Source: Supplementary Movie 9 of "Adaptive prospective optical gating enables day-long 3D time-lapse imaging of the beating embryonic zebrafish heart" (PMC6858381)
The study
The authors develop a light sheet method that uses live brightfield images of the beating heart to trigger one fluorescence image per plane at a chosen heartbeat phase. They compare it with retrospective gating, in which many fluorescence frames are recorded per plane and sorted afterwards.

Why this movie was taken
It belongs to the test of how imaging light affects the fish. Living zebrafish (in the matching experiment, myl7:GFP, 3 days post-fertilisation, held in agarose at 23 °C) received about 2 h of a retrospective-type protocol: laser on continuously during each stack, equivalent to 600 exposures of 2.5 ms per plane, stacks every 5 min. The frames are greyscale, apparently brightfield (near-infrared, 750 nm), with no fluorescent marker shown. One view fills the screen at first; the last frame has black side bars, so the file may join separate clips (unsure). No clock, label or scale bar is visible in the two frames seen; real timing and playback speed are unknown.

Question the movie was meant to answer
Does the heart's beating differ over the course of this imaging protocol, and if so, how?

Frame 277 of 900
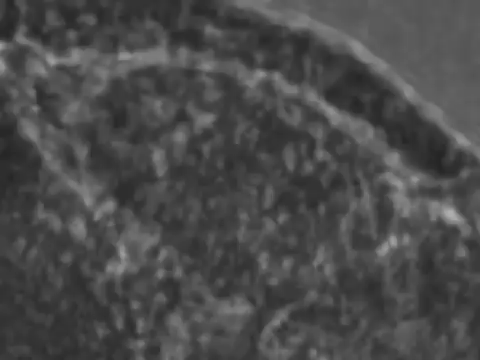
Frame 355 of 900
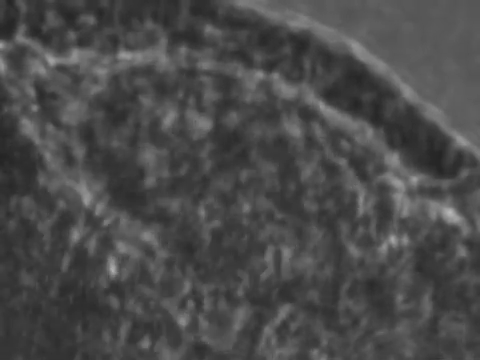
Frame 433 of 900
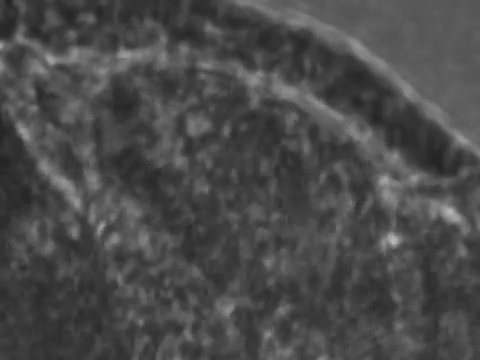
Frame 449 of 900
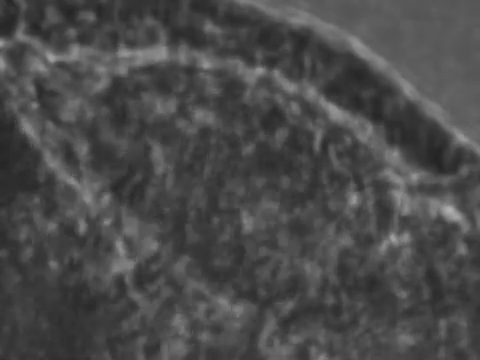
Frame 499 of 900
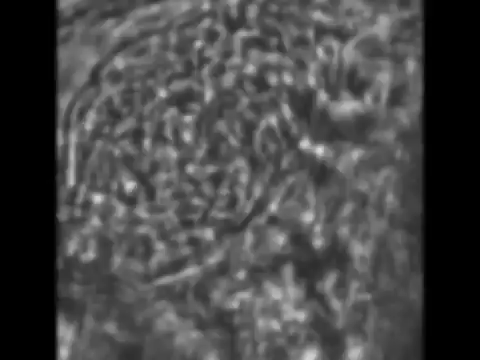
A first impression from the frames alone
The exposed heart slows and weakens together, yet its few visible beats are evenly spaced despite the arrhythmia label. By the earlier notes, the beat lengthened from about 28.4 to 34-35 frames and the largest wall swing roughly halved. Recurring wall positions near 294, 330, 365, 401 and 436 sit about one beat apart, with no missed or early beat. A steady slow rhythm with weak contraction suggests that pacemaker firing and working muscle are both depressed, with conduction still intact in this stretch. Two explanations remain: light injury spread over both tissues, or one shared cause such as energy or calcium-handling failure. Arrhythmia may be intermittent, or may show as varying stroke strength or atrioventricular conduction instead of timing. Simple warming would be expected to speed the heart. The comparison assumes equal playback speed.

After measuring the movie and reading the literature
Light-stressed fish heart slows but stays regular
In the one heavily lit fish shown, the heart beats about 18% slower and its visible walls move less, yet the roughly five beats on screen are evenly spaced, so the irregular rhythm named in the movie's own caption cannot be seen in this short clip.

What could not be tested comes first: rhythm over minutes, ejection fraction, atrioventricular delay and cause. The movie offers one exposed fish and about five beats after exposure.

Within those limits the heart slows. One beat takes 28.2 frames before exposure and 34.35 after some 20 laser-lit stacks, an 18% lower rate if playback is equal. It is also even. Three aligned intervals after exposure lie between 34.25 and 34.57 frames, while artificially shifting a beat by two to four frames is detected. Looking region by region, 30 of 30 rhythmic tiles share the period and none alternates; 18 of 48 tiles carry no usable rhythm. The left wall moves 14-15 pixels on each beat. The clip is not a loop.

The heart also moves less, but 'halved' is not a fair figure. The left wall loses about a quarter of its swing, the upper-left wall about 70%, and overall motion per beat falls to about 0.78. Against this, patch tracking found no loss, though blood cells confuse it, and the fish has moved between clips. The low-exposure heart slows too, by 6%.

The paper already reports nearly all of this. The title card names sluggishness, reduced ejection fraction and arrhythmia. The text gives rhythm changes in five of six fish, and Fig. 5a and Supplementary Fig. 4 plot the rise and fall of rate. The mean drop, about 142 to 115 beats per minute, agrees with the clip. Fish without laser kept their rate.

The apparent conflict with 'arrhythmia' has a plain explanation. The Methods say rhythm changes disturbed period finding eight times, infrequently, and only in this arm; five beats can easily miss such episodes. This fish may instead be the one in six without rhythm change. The caption's claim of visibly worse rhythm is not borne out in the clip.

The proposed mechanism is untested. One movement per period is compatible with intact conduction, but the chambers were not securely identified. In the nearest comparison, DLST-mutant zebrafish, low ATP gives a slow, regular heart whose contraction fails only under extra demand; that is a lead for shared energy failure, not evidence. Warming alone would speed the heart.

Verdict: the timing observation holds for this clip; slowing and weakening are published; the only addition is one short regular sample, most likely a matter of sampling. Interest is low.

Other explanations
(1) Unequal playback changes the apparent slowing: about 10%. For: no clock; the two arms probably play at different rates (the retrospective fish start faster in the paper, yet the movie beat is longer, 28.2 against 22.3 frames). Against: within-arm change matches the figure.
(2) Shift of position or plane explains part of the smaller wall swing: about 45% as contributor, about 15% as whole cause. For: clips differ; patch tracking shows no fall; the loss differs greatly between two sites (25% and about 70%). Against: slower flow over most of the heart; reported lower ejection fraction.
(3) This fish is the one of six without rhythm change, or the label does not fit it: about 20%; not separable here.
(4) 2:1 block or alternating strokes within the clip: about 3%; 0 of 30 rhythmic tiles. Half-rate spectral power 0.115 of the fundamental, against 0.081 before and 0.138-0.142 in the low-exposure clips, so slightly up on its own baseline but not above control.
(5) Energy shortage alone: about 10%. DLST mutants: regular, 1:1, slow, contraction spared unless demand is raised.
(6) Warming alone: about 3%; it raises rate.
(7) Mounting, anaesthetic or time: about 5%; no-laser fish unchanged in rate, but the low-exposure clip is 6% slower.

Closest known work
PMC6858381 (source, opened): same experiment; reports slowing, weaker ejection, and rhythm changes in 5 of 6 fish. Left as new: only that this one clip is regular over about five beats.
PMC4335124 (opened): DLST/schneckentempo zebrafish; slow, regular, 1:1-conducting heart from low ATP, contraction normal unless demand is raised. Same: regular bradycardia. Differs: genetic, no light, no weakening at rest.
PMC5747520 (opened): light-sheet mapping in zebrafish; 5 mW and above raises rate. Same: laser affects rate. Differs: acceleration; no late slowing in the passages read.
PMC11850918 (opened, passages only): low-dose heart imaging; no heart-rate injury measurement in those passages.

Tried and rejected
Patch tracking of swing: contrary result, unreliable. Ridge tracks at row 240, inner line and first baseline upper wall: lost the wall; upper wall repeated with static bands suppressed. Optical flow in the low-exposure arm: spoiled by side bars and outliers. Half-rate spectrum: too few beats, replaced by the tile test. Loop artefact: rejected. Movies 2 and 10 as replicates: unsuitable. Page image of the peer review file could not be shown.

